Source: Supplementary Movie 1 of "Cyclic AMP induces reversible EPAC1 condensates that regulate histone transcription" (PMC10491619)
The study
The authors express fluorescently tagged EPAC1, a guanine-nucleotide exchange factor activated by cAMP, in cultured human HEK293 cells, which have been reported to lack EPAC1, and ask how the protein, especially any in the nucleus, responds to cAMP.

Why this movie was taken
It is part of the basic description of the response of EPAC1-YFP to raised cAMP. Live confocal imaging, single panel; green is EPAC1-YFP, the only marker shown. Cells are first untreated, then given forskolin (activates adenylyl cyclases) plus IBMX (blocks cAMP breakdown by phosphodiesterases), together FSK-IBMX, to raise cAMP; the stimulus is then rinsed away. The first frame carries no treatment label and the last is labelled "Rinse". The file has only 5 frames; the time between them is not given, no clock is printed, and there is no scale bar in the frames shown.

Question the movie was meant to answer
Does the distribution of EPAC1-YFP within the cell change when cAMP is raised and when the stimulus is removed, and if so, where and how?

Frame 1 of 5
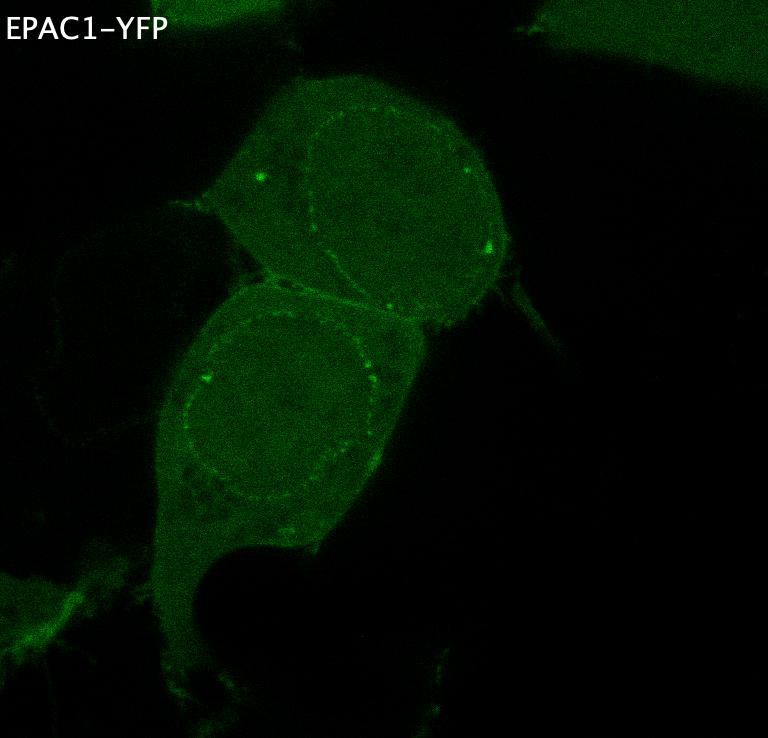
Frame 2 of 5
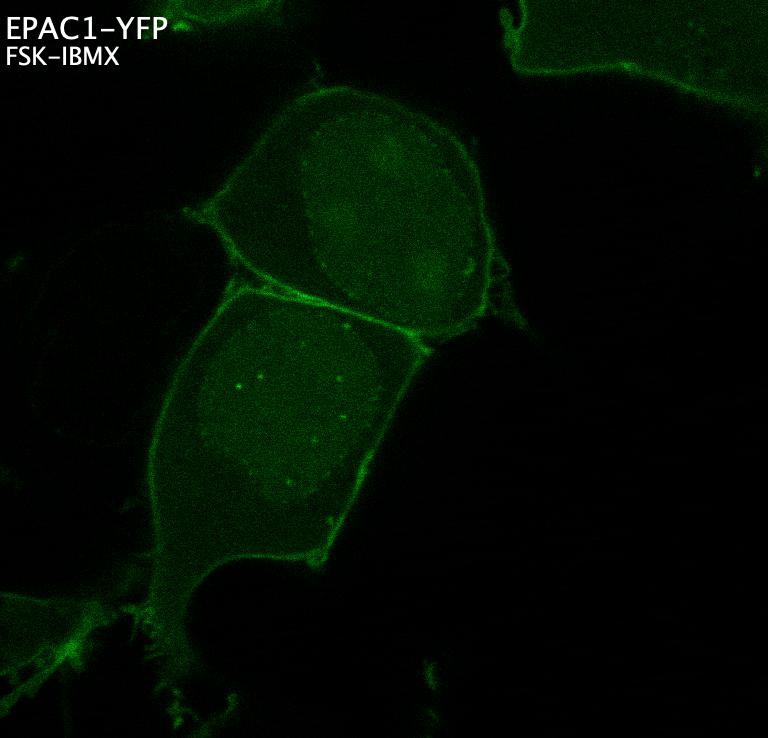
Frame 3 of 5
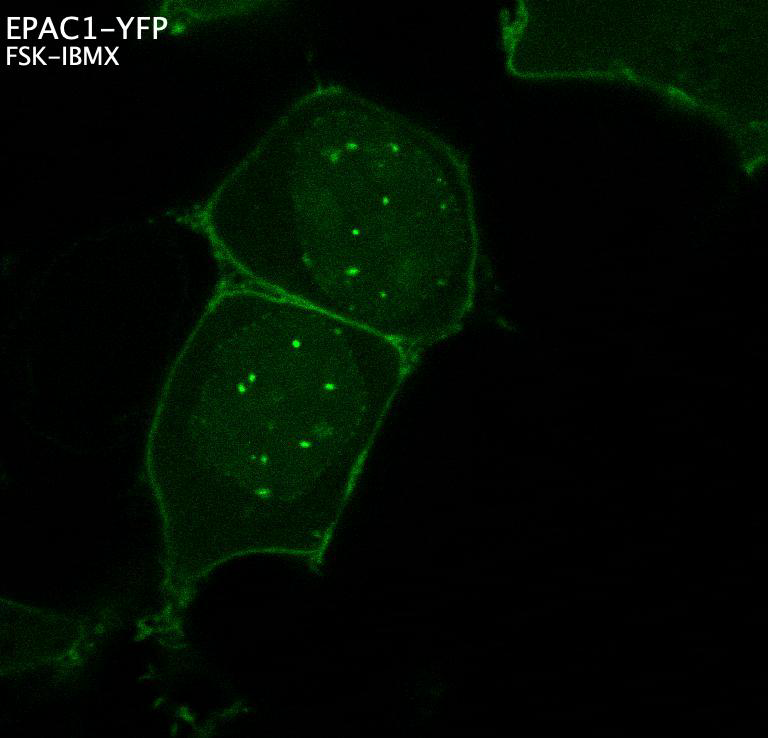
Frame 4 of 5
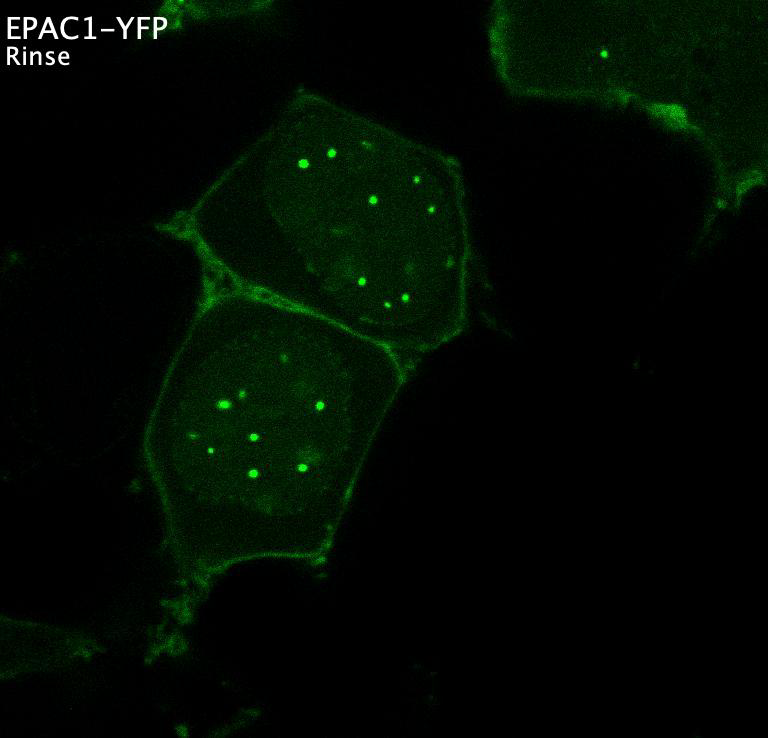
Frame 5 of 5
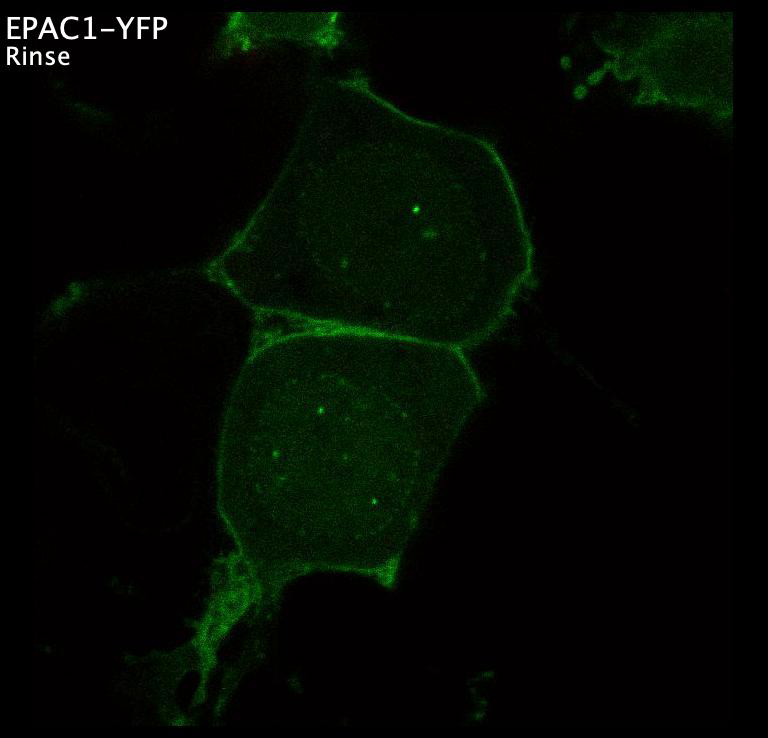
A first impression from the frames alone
Raised cAMP gathers nuclear EPAC1 into compact foci, most of which are lost after the rinse. Seen: no clear interior foci at rest, a few small ones in the lower nucleus in frame 2, about nine bright ones per nucleus in frame 3, brighter ones in frame 4, and about three per nucleus in frame 5. Known: EPAC1 is a soluble cAMP-activated exchange factor usually discussed at membranes and the nuclear envelope. Inference: cAMP binding exposes contacts that let nuclear EPAC1 condense or bind a scaffold reversibly. The cytosol, with the same protein, shows no comparable foci, so a nuclear partner or the lack of a competing membrane sink may be needed. HEK293 overexpression could set the threshold.

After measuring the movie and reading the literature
CAMP gathers nuclear EPAC1 into reversible droplets
When cAMP rises, EPAC1 in the nucleus gathers into bright round spots that largely disappear after the drug is washed away, which is the paper's own main result and was already in print the year before.

What these movies cannot test comes first: none has a vehicle, a mutant or a z-stack, so they show sequence, not cause.

EPAC1 is a cAMP sensor that switches on Rap GTPases. The first reader saw its nuclear pool gather into foci when cAMP rises and let go after the rinse. That is confirmed in 2 of 2 central nuclei. A strict detector finds no interior foci at rest, 0 and 4 in frame 2, 7 per nucleus in frame 3 and 8 in frame 4, when foci hold about 10% and 15% of nuclear signal. In frame 5 the count is only halved (4 and 5), but focus signal is down 76% and 88%.

Two cautions concern the rinse. Frame 5 is reframed and less sharp, and upper nuclear background drops too. And frame 4, labelled 'Rinse', is printed in Fig. 1b as 30 min of forskolin-IBMX; its brighter foci should not be read as growth after washout.

Reversal does not depend on this movie. In Movie 2, 2 of 2 measured cells lose 82-96% of focus signal on rinsing, depending on the box, and regain 41-66% on restimulation. Foci arise from an unfocused baseline in Movie 5, dissolve in hexanediol in Movie 4, and one bleached focus refills in Movie 6.

The best explanation is cAMP-triggered condensation. The paper reports that a cAMP-binding mutant fails, an EPAC-selective analogue works, a PKA inhibitor does not block it and untagged protein behaves alike; purified EPAC1 condenses more with cAMP, though some does without (Fig. 3). A nuclear partner is therefore not strictly required, although a SUMO-interacting motif is needed in cells. That the plasma membrane spares the cytosol by acting as a sink is untested, and cytosolic bodies do occur elsewhere.

None of this is new. It is the title, Figs 1-3 and the movie legend of the source, and a 2022 paper, cited but not opened, reports the phenomenon. The nearest independent paper opened, PMC12226364, shows it with other agonists.

I had one further idea, that membrane EPAC1 outlasts the nuclear foci after rinsing, from frame 5. Movie 2 speaks against it: there the membrane releases as fast or faster, and on restimulation foci return before the edge is clear. I keep it at 10%. A z-stack washout series scoring both pools in each cell would decide it.

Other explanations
1. Docking onto existing nuclear bodies (PML or histone locus bodies): about 35% as a contributor, under 10% as the sole cause. For: overlap with PML and NPAT, which exist before stimulation. Against: purified protein condenses alone; fusion events (Fig. 2d). Not testable in the one-colour movies.
2. Overexpression or tag artefact: about 10-15%. For: all movies are overexpression. Against: untagged EPAC1 and endogenous EPAC1 in HUVEC and SKOV3 are reported to do it (Fig. 1e), the endogenous case by fixed staining only.
3. Loss in frame 5 is only refocusing or bleaching: about 15% for this movie, under 3% for the phenomenon. For: reframing, lower sharpness, upper nuclear background also drops 29 to 21. Against: lower background steady while spot signal falls 88%; Movie 2 shows loss and return, although that cell also moves and changes shape.
4. Detector noise: under 1%. Strict detector finds 0 in frame 1 and 7-8 per nucleus in frames 3-4.

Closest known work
PMC10491619 (opened): the source; same construct, cells, stimulus, result and images. Nothing is left as new for the stated finding.
PMC12226364 (opened, passages): nearest independent paper opened. HEK293 with EPAC1-YFP, nuclear condensates after 7 min of 007-AM or isoproterenol, lost in the SIM mutant; washout not mentioned in the passages read. Later than the source.
PMC11335207 (opened, passages): EPAC1-EYFP nuclear condensates in HEK293 by heat shock, where R279E still forms them; states that R279E blocks the cAMP-induced ones.
Yang et al. 2022 Sci Adv, 'EPAC1 activation by cAMP regulates cellular SUMOylation and promotes the formation of biomolecular condensates' (not opened, not found by search; known from ref. 17 of PMC11335207, a check, and the source's mention): same phenomenon, earlier.
PMC5093460 (search abstract only): agonist-driven movement of Epac1 to the plasma membrane.

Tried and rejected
Detector noise: rejected. Saturation: affects brightness only. Bleaching: present, cannot by itself remove spots selectively. Refocus in frame 5: cannot be excluded for exact counts. Automated cytosolic spot count: not usable, hits lie mostly on edge, junction or nuclear rim. Edge-ray membrane measure: inconsistent (upper cell 38.5 to 44.6, lower 38.3 to 37.4 from frame 4 to 5; in the upper cell it was lower under stimulus than at rest), so only the junction value is cited. Different reversal rates of nuclear and membrane pools: not supported by Movie 2. Movie 5 onset: left cytosol falls 56 to 37 by frame 6, before many foci (foci), consistent with membrane first at onset, but membrane signal itself was not measured.

